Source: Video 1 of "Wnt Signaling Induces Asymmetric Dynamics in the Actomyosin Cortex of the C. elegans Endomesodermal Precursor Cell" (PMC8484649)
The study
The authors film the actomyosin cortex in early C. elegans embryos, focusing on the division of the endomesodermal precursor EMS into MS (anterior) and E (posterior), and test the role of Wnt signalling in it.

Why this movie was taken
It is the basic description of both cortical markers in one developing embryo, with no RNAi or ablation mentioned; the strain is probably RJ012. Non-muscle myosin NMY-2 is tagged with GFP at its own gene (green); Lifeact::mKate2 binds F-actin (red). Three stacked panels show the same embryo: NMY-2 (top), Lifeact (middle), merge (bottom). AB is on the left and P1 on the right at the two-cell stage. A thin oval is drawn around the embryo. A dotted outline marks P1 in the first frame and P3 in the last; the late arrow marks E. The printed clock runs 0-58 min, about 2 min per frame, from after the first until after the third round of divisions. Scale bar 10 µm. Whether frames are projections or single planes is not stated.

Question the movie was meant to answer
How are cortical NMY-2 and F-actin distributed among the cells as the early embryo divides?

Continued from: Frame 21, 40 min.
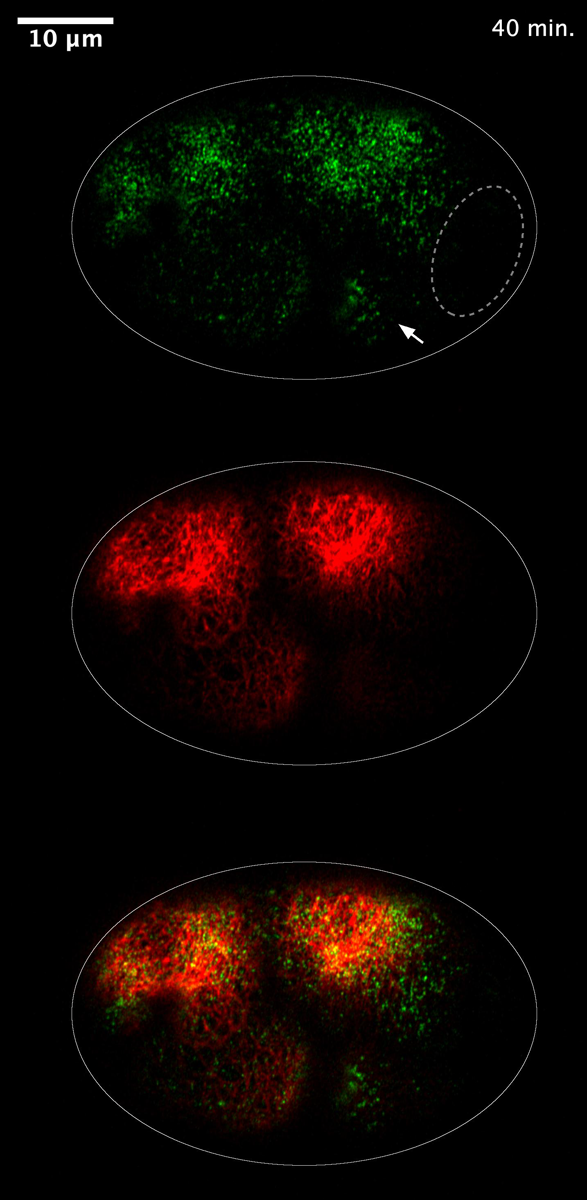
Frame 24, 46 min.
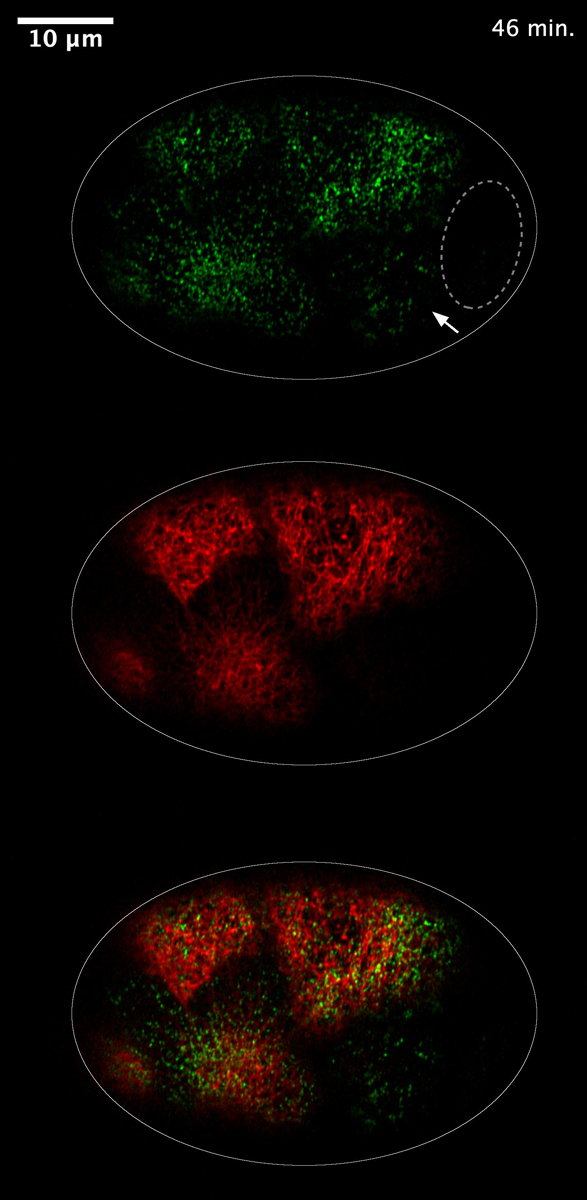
MS and E not only keep but enlarge the cortical difference created by EMS division, so unequal sharing at cytokinesis is unlikely to be the whole explanation. E's leftover furrow patch disperses by 42 min, and sparse NMY-2 puncta spread over its surface by 46 min, yet its actin stays barely detectable. MS dims in actin at 42 min, then loads more NMY-2 by 44 min and builds a denser actin centre with fine filaments radiating toward the AB-derived cells by 46 min. Myosin flowing toward the centre of MS's free surface, reported at this stage (PMC6776615), could gather that centre. The MS-to-E actin ratio grows from about threefold at 40 min to roughly tenfold at 46 min, although the display clips very dim signal. MS probably assembles or stabilises more actin than E; the puncta in E argue against simple loss of focus.

The AB-derived cells loosen their compact actin into open meshes. In the posterior one, actin spreads into the myosin-rich posterior cortex by 46 min, so that offset was temporary, as in ABp. The anterior one narrows its rounded lobe to a point facing MS, perhaps by adhesion, protrusion or squeezing between neighbours. By 46 min another actin-rich cell, probably also of the AB lineage, shows a small surface at the embryo's anterior end beside MS. The outlined germline cell remains nearly devoid of both markers.

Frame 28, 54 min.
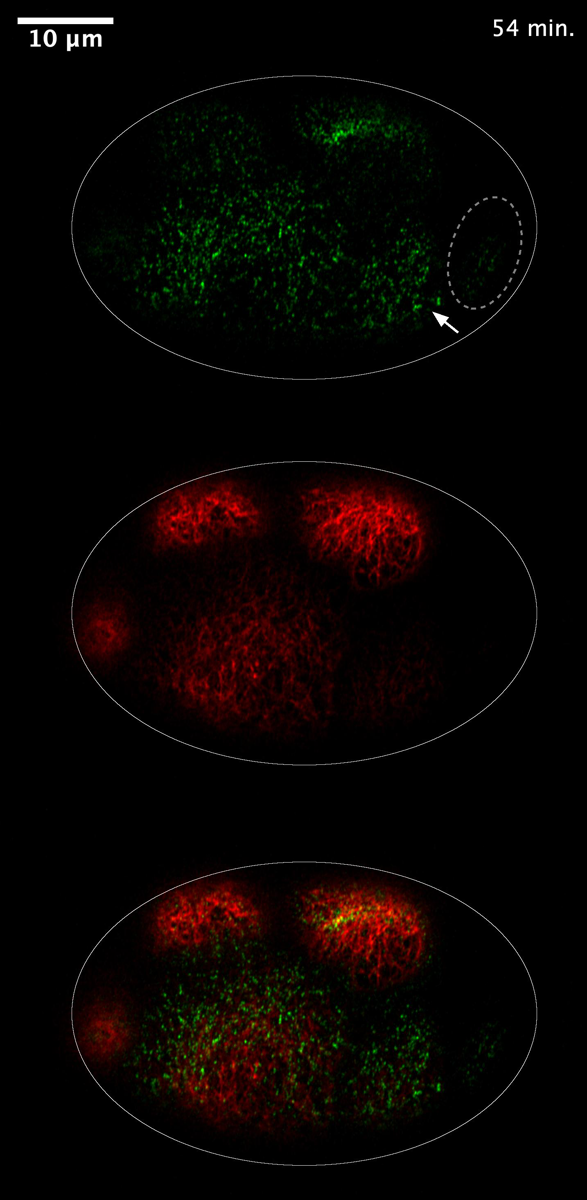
The AB-derived cells run through the same cortical cycle as AB: they round up, unload myosin, then begin to build a ring. The anterior cell retracts its point by 52 min and the posterior one becomes a compact oval. NMY-2 falls in both by 52 min while actin stays strong. By 54 min the posterior cell gathers NMY-2 into a band along its outer side, with long actin filaments, many of them fanning away from it. This is probably an early contractile ring, though no furrow shows. The anterior cell has only opened an actin clearing.

MS spreads into the space vacated by the rounding cells. Its NMY-2 cluster at 48 min disperses, and its actin thins into an open mesh, probably by dilution or turnover. E gains NMY-2 puncta and a faint actin mesh, so its actin is low rather than absent, and the gap with MS narrows. P3 shows sparse NMY-2 but no clear actin, again separating the two markers in the germline.

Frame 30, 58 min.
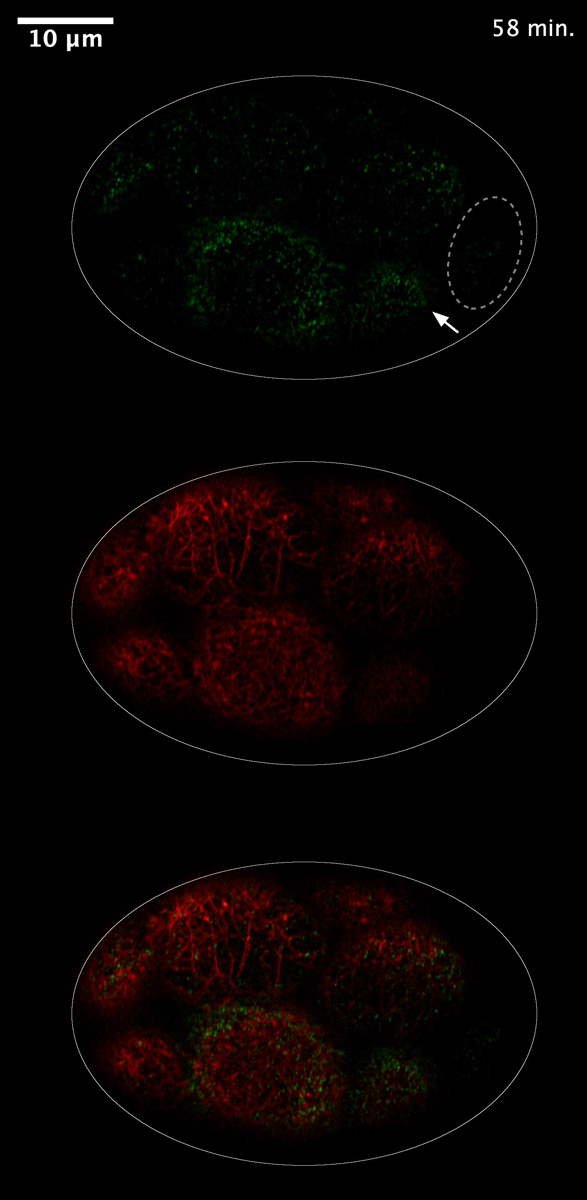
The posterior AB-derived cell has probably completed the division its band announced. By 56 min the NMY-2 band is gone, and a dark cleft separates a small visible actin patch on the outer side from the larger cell, which then opens into a loose mesh. The anterior AB-derived cell spreads toward it, its actin clearing widening into long filaments across sparse myosin. A further cell, whose actin-rich surface has been visible at the anterior end beside MS since 46 min, has probably divided too. Its single rounded signal draws apart by 56 min into a bright part beside MS and a fainter part nearer the anterior AB-derived cell, and by 58 min two actin-rich surfaces of similar size face each other across a gap. It is probably of the AB lineage, though the second surface could come from another cell moving into view.

MS takes the opposite course, contracting from a broad sheet into a compact oval with a finer, more even actin mesh, probably rounding for mitosis. Its NMY-2 forms an anterior, outer-side arc by 56 min, then a rim around a depleted centre, perhaps through polar relaxation or outward flow. E also becomes more compact and carries as much NMY-2 as MS, yet only about a third of its actin. P3 remains myosin-poor with no clear actin. The actin ranking MS, E, germline therefore outlasts the cortical cycles, but the gap between the AB lineage and MS has narrowed: MS now matches the thinned anterior AB-derived cell and exceeds the posterior one.

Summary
The actomyosin cortex is a contractile layer whose actin and myosin are renewed each cell cycle, and here cycle and lineage control the two markers differently. At 0 min AB holds about three times more NMY-2 and six times more F-actin signal than P1. AB gathers NMY-2 into an equatorial band by 8 min and has divided by 10 min. P1 polarises its myosin toward AB, forms a band about 60% of the way back at 10 min, and by 12 min has produced a larger EMS and a smaller P2. ABa and ABp then load myosin, round up, and unload about 80% of it by 30 min; their actin follows by 32 min, and their own divisions are probably largely out of view. EMS loads myosin later, rounds, shows an anterior bias of both markers at 36 min and has divided by 40 min. MS then builds a much denser actin mesh than E. By 58 min MS is compact, probably approaching mitosis, and a further cell at the anterior end has probably divided. RhoA, cortical flow and Wnt are plausible drivers, but this movie does not test them.

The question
The movie answers this partly. F-actin follows lineage clearly: highest in AB and its descendants (0, 12, 30, 40 min), lower in EMS and MS, lower still in E (40, 58 min), and faint to undetectable in the outlined germline cells. The steps vary with time: MS has about three times E's actin at 40 min, roughly ten times at 46 min and three times again at 58 min, when MS also matches some AB-derived cells. NMY-2 is richer in AB at 0 min, but its rank changes with the cell cycle: EMS matches ABa and ABp at 20 min and exceeds them at 30 min, and E matches MS from 52 to 58 min. The germline is usually myosin-poor, with transient patches. The limits are one embryo, one visible surface, 2-min sampling, and display settings that saturate the brightest actin and clip the dimmest signal. General actin dimming late may include bleaching, so comparisons within a frame are safest.

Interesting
Myosin drops before division ahead of actin: in AB at 6 min, its daughters at 30 min and AB-derived cells by 52 min. In the AB daughters actin follows within 2 min; in AB it instead stays dense into the ring. This could be a reset of RhoA activity that frees myosin for the ring. Other work places loss of free-surface myosin around mitotic onset (PMC6776615). I am fairly sure of the drop, less of its stage and cause. Film a RhoA sensor, NMY-2 and chromosomes every few seconds.

ABp's P2-facing cortex is myosin-rich but actin-poor at 12–18 min, and the posterior AB-derived cell resembles it at 40 min. P2 contact could separate the markers. At the later time, so could the flow from cell contacts toward the free-surface centre known at that stage (PMC6776615). Overlapping cells could mimic this. Confidence is moderate. Add a membrane marker, track flow, and remove P2 or its signals.

EMS carries dense NMY-2 on dim actin at 20 and 30 min, and E repeats this late. Either little actin supports much myosin, or Lifeact is scarcer or binds less well in P1 descendants. The mismatch is clear; its meaning is uncertain. Compare phalloidin staining and a second actin probe, then measure EMS tension by cortical laser cutting.

